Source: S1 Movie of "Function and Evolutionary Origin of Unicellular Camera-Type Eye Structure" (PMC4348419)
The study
The authors isolate single cells of Erythropsidinium, a unicellular marine plankton organism that they could not culture, from coastal water in Japan. They examine its ocelloid, an eyespot organelle with a lens-like part (hyalosome) and a pigment cup-like part (retinal body), and ask how it is built and what it does.

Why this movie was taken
It is part of the basic description of live specimens, seen under bright-field and fluorescence microscopy. No treatment or added stain is stated. Red is autofluorescence of the retinal body; the paper does not explain the yellow-green glow. There is one panel: the first frame is fluorescence on a dark background, the last is bright field on a grey background. Whether both show the same individual is not stated. Cells also have a nucleus, two flagella and a piston, but nothing is labelled in the frames. No scale bar or clock is visible, and the frame interval is not given; many frames are repeats.

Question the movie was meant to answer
How does the ocelloid of a live cell look in bright field and fluorescence, and what does this say about its optical properties?

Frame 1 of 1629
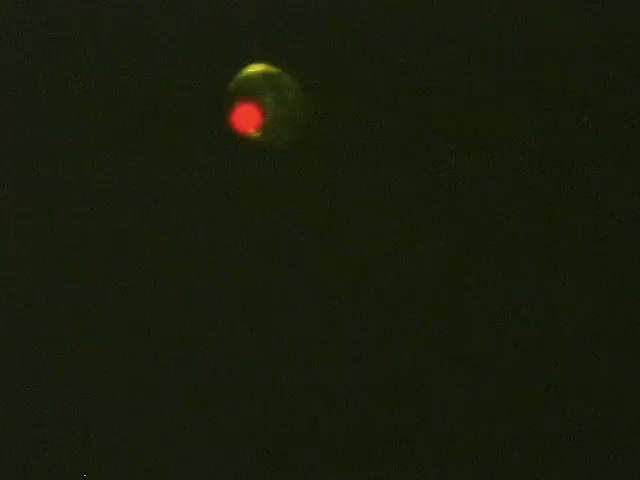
Erythropsidinium belongs to the warnowiids, predatory single-celled dinoflagellates that fit a camera-like eyespot, the ocelloid, inside one cell. The transparent hyalosome acts as the lens, and the pigmented retinal body sits behind it as a cup. Ultrastructural and genomic work on related warnowiids indicates that the retinal body derives from a plastid and that mitochondria form a cornea-like layer over the lens. The arrangement suggests that the lens concentrates light onto the cup, perhaps helping the cell detect light direction or prey. The movie probes how these parts handle light in a live cell, with no stain stated.

Here the retinal body dominates: its autofluorescence forms one compact, intense disc against one side of a faintly outlined, rounded body, probably the cell. The emitting pigment is therefore concentrated in one organelle rather than spread through many chloroplasts, as in a typical photosynthetic dinoflagellate. Plastid-derived pigment would fit, but the signal alone does not identify it. The disc looks saturated, hiding any layering in the cup. A weaker glow brightens into a cap along the margin, with a small spot beside the retinal body; endogenous fluorescence or light redirected at curved surfaces could explain it. The hyalosome, flagella and piston cannot be identified, and one frame cannot show movement.

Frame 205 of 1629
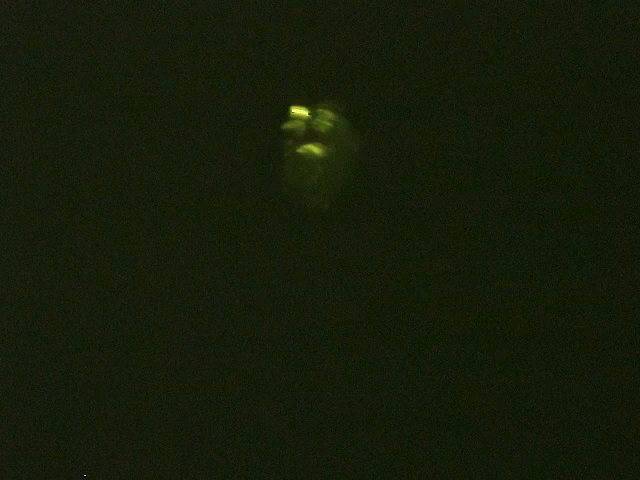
The cell tumbles, and its retinal body goes from an intense autofluorescent disc to almost no visible emission. For most of the interval the disc stays steady while the cell drifts slowly, so there is no gradual fade that would suggest bleaching. Then the cell swings and rolls: the disc travels with it, stretches into an oval, dims to a blurred streak and is gone a few frames later. The body can be followed throughout and the dark background does not change, so this is one cell turning rather than a cut or an altered exposure. The emission is therefore strongly directional, and dense pigment or the hyalosome may block or redirect it from some sides.

The weaker glow behaves differently. While the cell is quiet, the marginal cap resolves into a beaded arc with an orange-tinged point, and the spot beside the retinal body into several grains, so part of this glow comes from discrete structures near the surface and ocelloid. During the tumble it flares into broad patches that shift from view to view, as light scattered or reflected at folds or granules would. The cell ends elongated, with bright patches clustered at one end around a dim, reddish-dark area that is probably the retinal body seen from its dark side. The hyalosome cannot be assigned.

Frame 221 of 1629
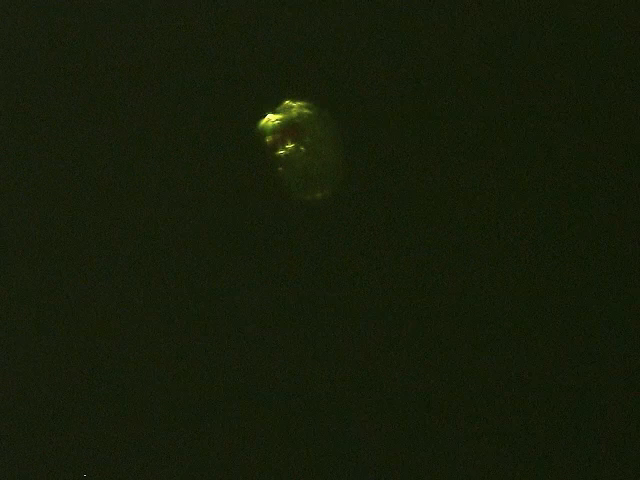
The cell slows after its tumble and comes into better focus, with its weaker-glowing material packed at one end around what is probably the retinal body. The broad patches resolve into a granular crust and a row of fine grains, with a few more along the flank and faint ones at the opposite pole. This sharpening need not mean that the patches broke up; they look like motion-blurred clusters of small bodies or surface relief. This weakens the idea that they include refracting ocelloid parts.

Between crust and grains, the dim area now shows weak emission matching the retinal body's autofluorescence. The organelle is thus still present in this same cell, but at less than a tenth of its peak brightness in the opening view. Since the cell was followed through the turn and the background stayed the same, its orientation is the likeliest reason. The grains could be fluorescent inclusions, such as food or storage bodies, but their flaring during the tumble favours light scattered from granules or folds. The hyalosome remains unidentified.

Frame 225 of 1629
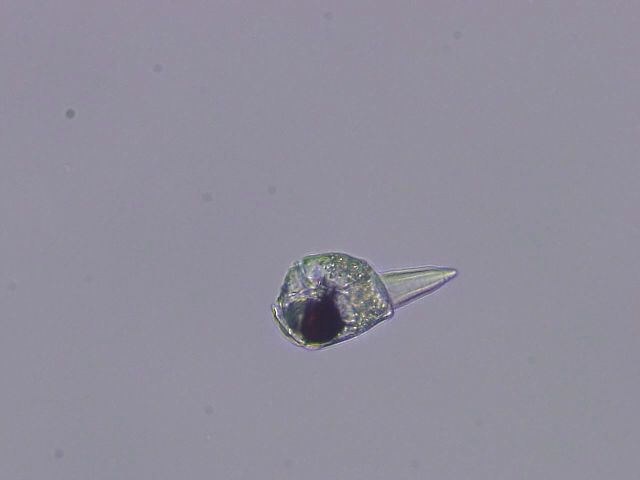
The retinal body is now seen absorbing light instead of emitting it: the movie cuts to bright field, and the organelle blocks transmitted light as a nearly black mass with a deep red centre. Dense pigment like this could act as a screen, letting light reach the ocelloid mainly from one side. The red here is probably transmitted light, not the autofluorescence seen earlier. Against the pigment, toward the end away from the piston, lies a clear, curved, faintly banded zone that is probably the hyalosome, which would place a lens directly in front of its cup.

The piston projects from the opposite end as a tapered, lengthwise-striated cone. In other work on this genus it extends and retracts rapidly, but it holds still over these few frames. Refractile granules crowd the piston-side cytoplasm. They could be food or storage bodies, but their distribution does not clearly match the glowing grains around the retinal body, and this may be another individual.

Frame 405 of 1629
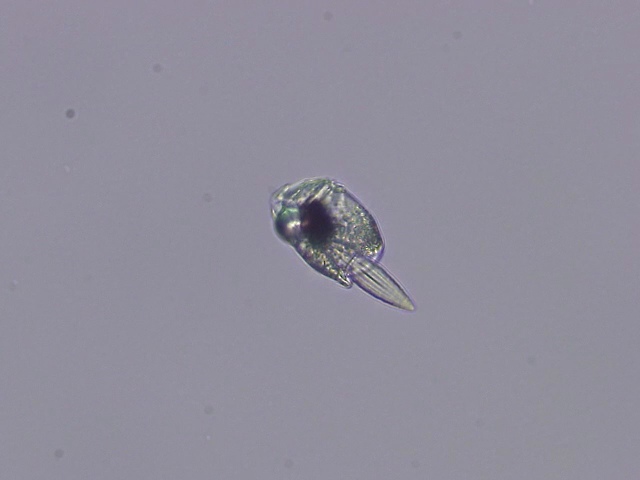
The piston now shows its contractility, and the cell body recoils as it fires. The cone first becomes shorter and blunter, though tilt may contribute. Then a thin thread grows out of its tip, taking the piston to roughly three times its resting length, nearly two body lengths. The cone beneath keeps about its former length and breadth, so the thread is added at the tip rather than the whole organelle stretching evenly; material is probably being redistributed. The thread is held briefly, then withdrawn into the cone in fewer frames than it took to extend.

During extension the body jumps backward by about a third of its length while the tip advances, and it does not return on withdrawal. A stroke can thus displace the cell, in keeping with a role in locomotion suggested elsewhere (PMC12114471). The lengthwise striations would fit fibrous or microtubular bundles, but the driving mechanism cannot be seen, and no prey is visible.

Before the stroke, the cell turns and rolls, bringing the ocelloid into profile. The hyalosome bulges as a smooth dome at the cell margin, directly in front of the retinal body, supporting the earlier identification. A bright spot in the dome, facing the pigment, shows that it refracts light strongly, but does not demonstrate an image or focus on the retinal body.

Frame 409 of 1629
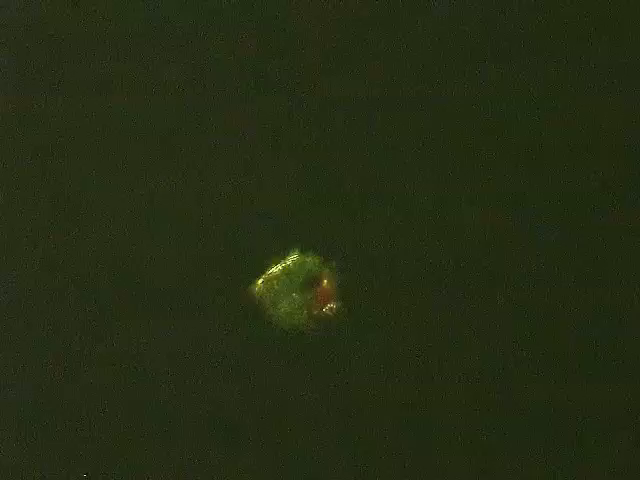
The retinal body is again seen by its autofluorescence, because the movie cuts from bright field back to a fluorescence view; nothing here is a response of the cell. The organelle emits a dull red patch near one side of the cell, far weaker than the opening's saturated disc. The background and the cell's own glow are brighter than in the opening, so a lower exposure alone would not explain this. An orientation showing a dim side of the retinal body, as in the earlier tumble, fits well, although this may be another individual. A darker zone on its inner side could be dense pigment absorbing the cytoplasmic glow, in keeping with the screening seen in bright field.

The weaker glow now also fills the cell body diffusely, so the discrete grains described earlier are not its only source. Green autofluorescence is known in other heterotrophic dinoflagellates (PMC13103706) and could contribute here. The brightest grains flank the retinal body, while a streaked highlight follows the opposite margin, perhaps light scattered at surface folds, although video line artefacts may add to the streaks. Neither the hyalosome nor the piston can be identified.

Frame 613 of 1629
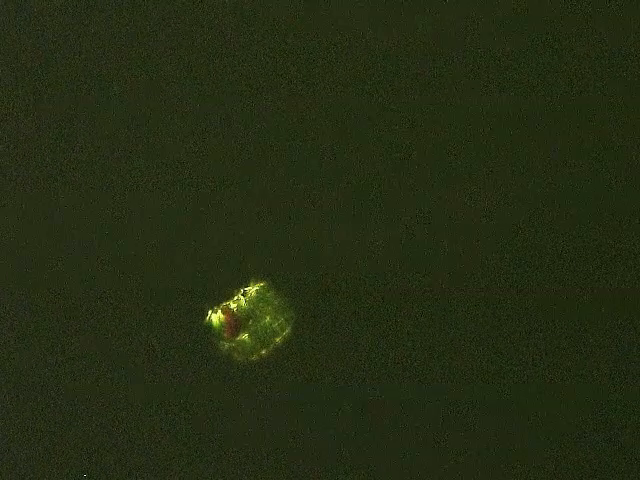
The cell tumbles vigorously early in the interval, turning over several times as it moves, then settles into a new orientation with only slight rocking. The turn carries the retinal body to the other side of the cell as we view it. Such quick, repeated turning is more like flagellar swimming than passive drift, but neither the flagella nor the piston can be seen.

The retinal body does not stay dim. It begins dull, brightens to about twice its resting emission partway through the tumble, fades into blur, and is dull again once the cell settles. This rise and fall during one continuous movement, without a change in background, again points to emission that depends on viewing direction, although motion blur affects the sharpest changes. It remains well below the opening's disc, so another individual or a less favourable angle is still possible.

The weaker glow also changes with angle: broad patches flare beside the pigment and along the margin, then give way to sharp streaks along the adjacent margin and a beaded row opposite. This favours scattering or reflection by surface folds or refractile bodies over uniformly fluorescent granules. The diffuse body glow persists and may still be autofluorescence. The streaks beside the pigment cannot be assigned to the hyalosome.

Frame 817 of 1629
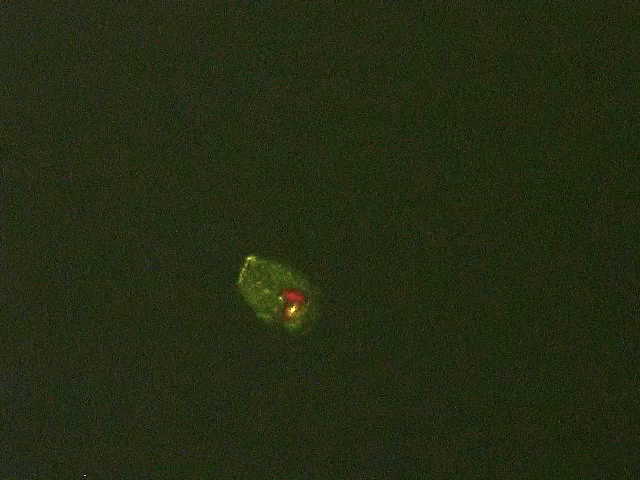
The cell tumbles again after a still period, and its retinal body turns from a dull patch into a strong autofluorescent source. The movement can be followed without a cut. The emission brightens partway through, is lost while the cell is most blurred, returns dull, then rises to about twice its starting brightness as the cell settles into a narrower oval with the retinal body on the opposite flank. Orientation alone can thus greatly change the emission, as in the opening tumble. The retinal body is probably directional: viewed from one side its pigment may screen its own emission, while another side is exposed.

A compact bright spot appears over the retinal body while the organelle is still dull, shines most strongly at its middle, and fades as a slight further roll brightens the red emission around it. It then sharpens again as a small glint toward one edge. The spot and the retinal body therefore respond differently to a small change in angle. The hyalosome could be directing light there, but a surface reflection or an overlying granule would look similar. The marginal glow meanwhile shrinks to a thin rim at the far pole, again favouring angle-dependent scattering, while the diffuse body glow persists.

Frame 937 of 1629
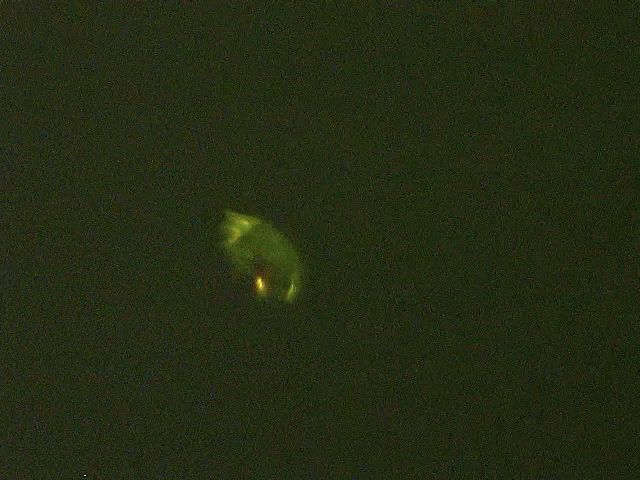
The cell holds still, then rolls and swims through a loop, and the retinal body's emission switches again. The organelle stays a compact, strong autofluorescent source through most of the movement, slightly above its level at rest. Late in the loop, as the cell turns once more, the signal collapses within a few frames to a faint blur and then to a dark, faintly reddish area. Having now brightened and dimmed over successive turns, the retinal body is unlikely to be gaining or losing pigment. This strengthens the idea that the cup's emission depends on viewing direction, probably because dense pigment screens it from some sides, although motion blur contributes at the moment of loss.

The bright spot beside the retinal body narrows to a streak as the roll begins, is lost while the organelle still shines strongly, and is bright again when the pigment looks dark. Its brightness therefore does not simply follow the retinal body's emission. An ordinary fluorescent granule should vary less with angle unless hidden, so light redirected by the hyalosome or reflected at the cup is more likely; neither focusing nor the lens itself is resolved. The opposite pole's glow also flares, then breaks into streaks, consistent with angle-dependent scattering.

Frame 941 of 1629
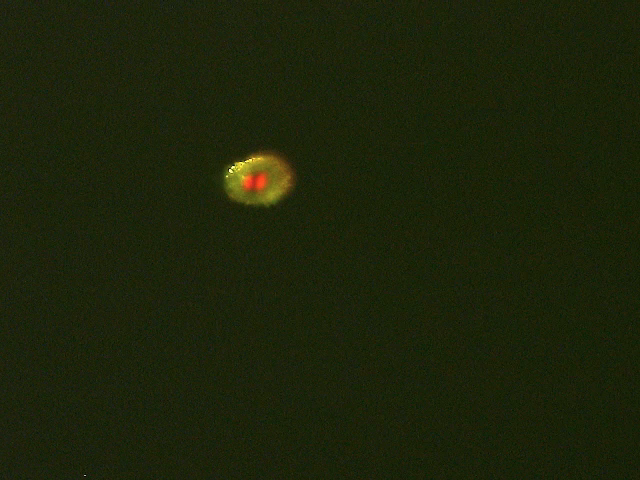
The retinal body now emits strongly as two autofluorescent lobes, but the jump is probably a cut rather than a response by the cell. Within two frames the elongated cell becomes a smaller, rounder outline elsewhere in the field, the background noise drops at the same moment, and nothing then changes. This brightening therefore cannot be added to the evidence that turning alone alters the emission.

The round outline, with the retinal body near its middle rather than at the margin, suggests a view closer to the cell's long axis, though it may be another individual. The narrow darker band between the lobes could be a screening pigment layer, an overlying structure, or the cup's emission split by refraction in the hyalosome. Two separate retinal bodies, as might occur before division, cannot be excluded. The hyalosome itself is not resolved.

The cell's diffuse glow is brighter, and fine beads line one margin, recalling the beaded arc near the opening. The orange-tinged opposite rim could be scattered retinal-body light, or colour fringing.

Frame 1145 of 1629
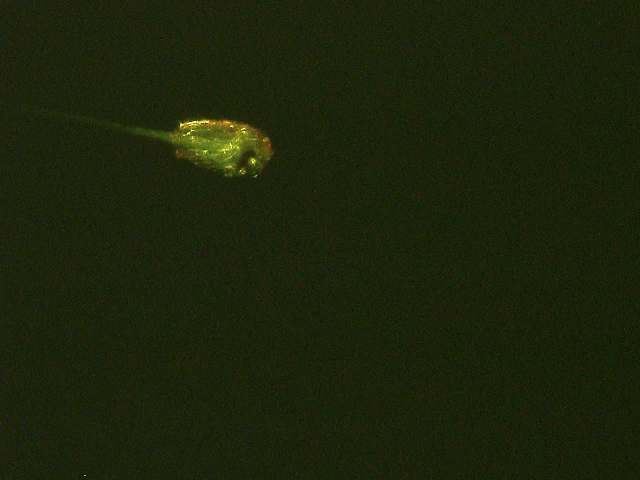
The cell turns from a near end-on view into profile, and its piston becomes visible and extends to about one and a third body lengths. Some of this gain could come from the piston swinging into view, but most of it comes after the body has settled, so true extension is likely. The tip reaches furthest shortly before the end of the interval, then fades or begins to draw back. The piston shows only the weak glow, fading toward its thin tip, with none of the retinal body's signal.

One of the two bright lobes fades while the other rounds into a single disc as the turn begins. This weakens my earlier alternative of two retinal bodies, although two bodies lying in line would also look like one; an overlying structure or refraction probably split one cup's emission. The disc narrows to an ellipse, then nearly disappears, leaving a dark area with a compact bright spot, while the body glow persists. With no cut or change in background, this supports directional emission: strong when the view is nearly along the cell's axis, weak in profile. Pigment screening could explain it, but the hyalosome might also concentrate excitation or emitted light when the view lies along its axis. The spot may be a lens highlight, though this is unconfirmed.

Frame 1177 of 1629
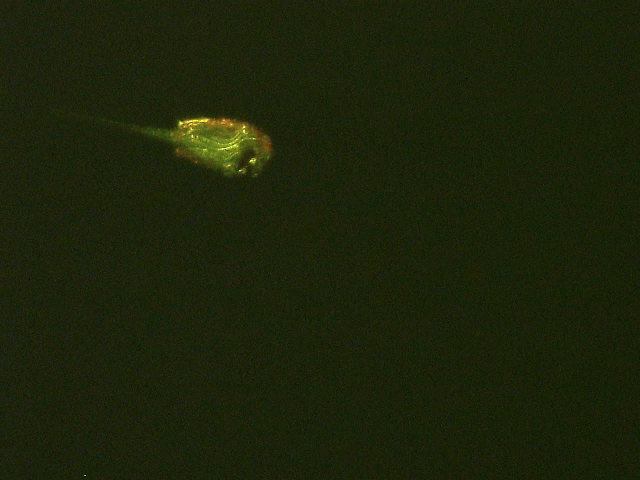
The cell partly draws its piston back while the body stays in place. The visible piston shortens by roughly a fifth, mostly in the first half of the interval, then holds. This is far milder than the stroke seen in bright field, and because the tip is so faint, tilt or defocus could account for some of the loss.

The body probably rolls slightly or comes into better focus, because broken streaks join into continuous wavy lines that run lengthwise and bend around the ocelloid. Such lines would fit light scattered along surface folds or a groove edge, supporting the earlier scattering interpretation, though a flagellum lying in a groove is also possible.

The retinal body stays dark throughout, as expected if its emission depends on viewing direction and the cell keeps nearly the same pose. The bright spot beside it shrinks to a sharper glint, so it remains a possible hyalosome highlight, but not a demonstrated focus. Weak reddish patches persist along the margin, so this signal is not confined to the retinal body; scattered light or other inclusions could explain them.

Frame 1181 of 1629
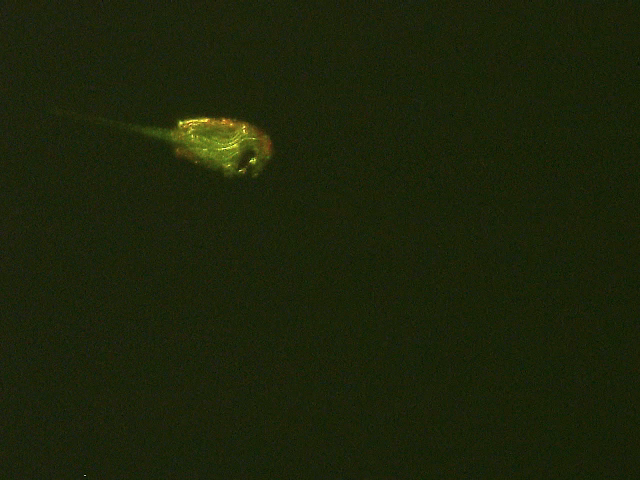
The cell is essentially at rest over these few frames: the body keeps its place and pose, and the piston stays partly extended at the same length, so the earlier partial withdrawal has not continued. With many repeated frames, such a short hold says little about how long the piston can stay out.

The retinal body remains dark, its outline only slightly clearer, probably from a small change in focus or roll. It looks almost as dark as the surrounding water while the adjacent cytoplasm glows. This fits dense pigment blocking the cell's glow as well as showing little emission of its own from this side. Two glints sit along the edge of the pigment facing the nearest cell margin, where the margin has a dark gap. A clear, non-emitting hyalosome could fill that gap, with the glints marking its surface or the cup rim, but a surface groove would look similar.

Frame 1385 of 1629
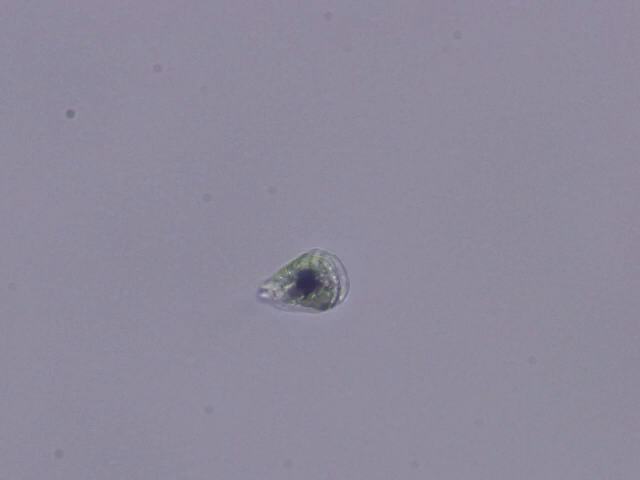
The retinal body is again acting as a light absorber, because the movie cuts to bright field; the change from the previous view is not a response of the cell. The cell mostly holds its pose, but in one quick jerk it shifts by about two thirds of a body length, away from its piston end, and then settles again. Swimming or a rapid piston stroke could drive this, but the body and piston are blurred at that moment, and a shift of the preparation cannot be excluded.

The pigment first looks diffuse, then sharpens into a compact, nearly black mass near the middle of the cell. The outline keeps nearly the same shape, so this is probably focus moving to the depth of the ocelloid, perhaps with a slight roll, rather than pigment gathering. The piston otherwise rests as a short, pointed cone. At the end the view softens abruptly, the cone looks shorter, and its tip shows as two small points, so a roll or focus change is starting to separate two overlapping projections.

At the opposite end, clear curved bands cross most of the cell's width, separated from the pigment by granular cytoplasm. They are more likely groove or surface folds than the hyalosome, which may lie above or below the retinal body here. Such folds could also have scattered the marginal streaks seen in fluorescence.

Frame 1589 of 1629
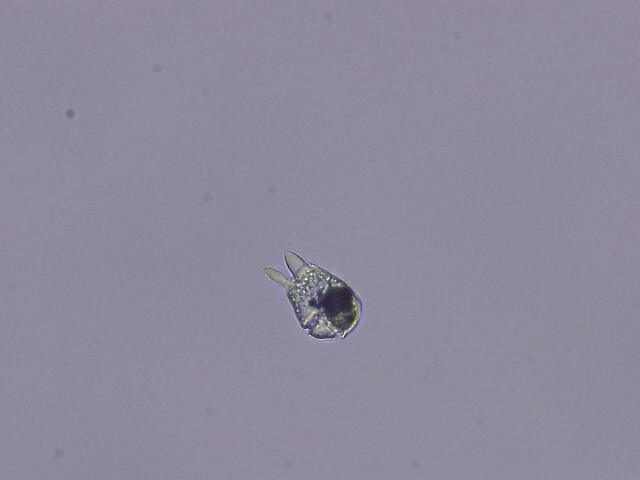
The cell tumbles early in the interval, then holds almost still, exposing more of its architecture. It can be followed through the turn, so this is one individual in a new pose. As it slows, a brilliant spot with a coloured rim shines in front of the retinal body, toward the end away from the projections. The spot fades as roll and focus change, leaving pale, banded, lens-like layers in the same place. This is probably the hyalosome refracting the transmitted light, beside its cup; light landing on the pigment is not shown. A ring-like body beside it also fades and cannot be identified.

Two projections extend from the piston end: a broad, pale cone and a narrower rod, which lengthens slightly early on and then holds. They were overlapping in the earlier view. One is probably the piston and the other perhaps a cell lobe, but a second piston is possible, since Erythropsidinium rarely has two (PMC2694157).

The retinal body now lies against one flank, with a dark extension reaching into the granular cytoplasm. Its dark area roughly doubles as the cell settles, which is probably a newly exposed and better focused side rather than spreading pigment. Notches in the margin away from the projections separate a small cap, supporting my reading of the earlier curved bands as groove folds.

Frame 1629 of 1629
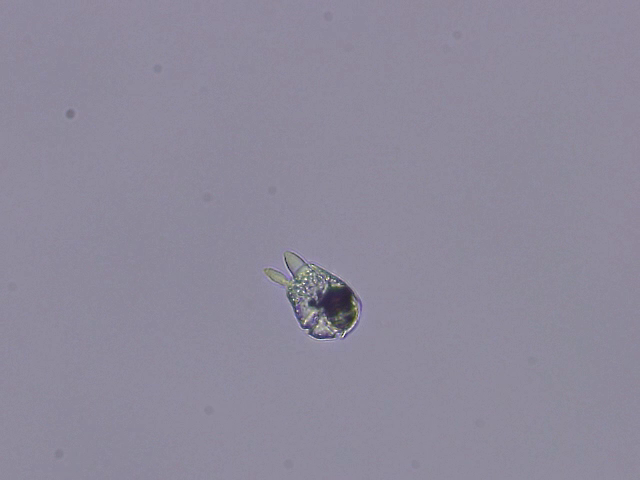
The cell is at rest as the movie ends: its body keeps the same place and pose, and neither projection lengthens, bends or withdraws. The contractile piston is thus in a quiet phase, although repeated frames may make the pause look longer than it was. Since neither projection moves, this stretch cannot settle which one is the piston.

The retinal body stays dense and dark, with the same extension into the granular cytoplasm and no change at its edges. This pigment is therefore stable while the cell is still, consistent with its earlier changes in appearance coming from turning, focus and cuts rather than from pigment moving.

Taken together, the movie shows a retinal body that absorbs transmitted light strongly and emits autofluorescence that varies with the view. It supports a refractive hyalosome, but does not show that the lens focuses light onto the cup or that the cell responds to light.

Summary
*Erythropsidinium* builds its ocelloid by placing a clear, refractive hyalosome in front of a densely pigmented retinal body. The retinal body opens as a strong, compact autofluorescent source (frame 1), then almost disappears as the same cell tumbles (205–221). Bright field shows it as a nearly black mass (225). By 405 the cell has turned, so the hyalosome bulges at its margin directly before the pigment. During this interval the piston sends out a thread, reaching about three times its resting length, and withdraws it; the body recoils by about a third of its length.

In the next fluorescence view, the retinal body brightens and dims during one tumble (409–613), is bright at 817, and goes dark only late in a swimming loop (937). After a probable cut, it is bright at 941, then darkens as the cell turns into profile and extends its piston, which then partly shortens (1145–1181). Bright field returns by 1385. The cell then tumbles, shows a bright refracted spot in its hyalosome, and ends at rest with two projections at one end (1589–1629). The first bright-field cell looks clearly larger than the last, so different individuals or magnifications are probably shown.

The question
The movie answers this partly. In bright field, the hyalosome is a clear dome that bends light strongly, lying against a retinal body that absorbs transmitted light; frame 405 shows this best, and a second bright-field view, on the way to 1589, repeats it. In fluorescence, the retinal body is the main source of red autofluorescence (1, 817, 941), but looks nearly dark in other poses (205, 937, 1177), with glints beside it in some of them. Because single cells were followed through these changes without a cut, the visible emission very probably depends on viewing direction, through pigment screening, lens effects or both. The hyalosome emits no signal that can be assigned to it. The movie does not demonstrate that it focuses light onto the retinal body, nor that the cell detects or responds to light.

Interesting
1. The retinal body's autofluorescence switches with cell orientation (1–205, 409–937, 941–1145). In the opening tumble it falls to below a tenth of its peak within a few frames. This could mean that its pigment shields one side, or that the hyalosome channels excitation and emission along one axis. I am confident in the dependence, less in the cause. Rotating one held cell under fixed exposure, in focus stacks, would test it.

2. The piston lengthens by adding a thread at its tip while its cone keeps its shape, and the body is pushed back (225–405). Material may slide along the piston during a stroke, and the stroke may help move the cell. The shape change and recoil are clear, but the mechanism is a guess. High-speed imaging with labelled microtubules or contractile fibres, plus calcium manipulation, could separate explanations.

3. Weak patches resembling retinal-body emission lie along the cell margin (1177). They could be ingested algal pigment, other plastid-derived bodies or scattered light. My confidence is low. Emission spectra from patches and retinal body, followed by electron microscopy or comparison of fed and starved cells, would help.

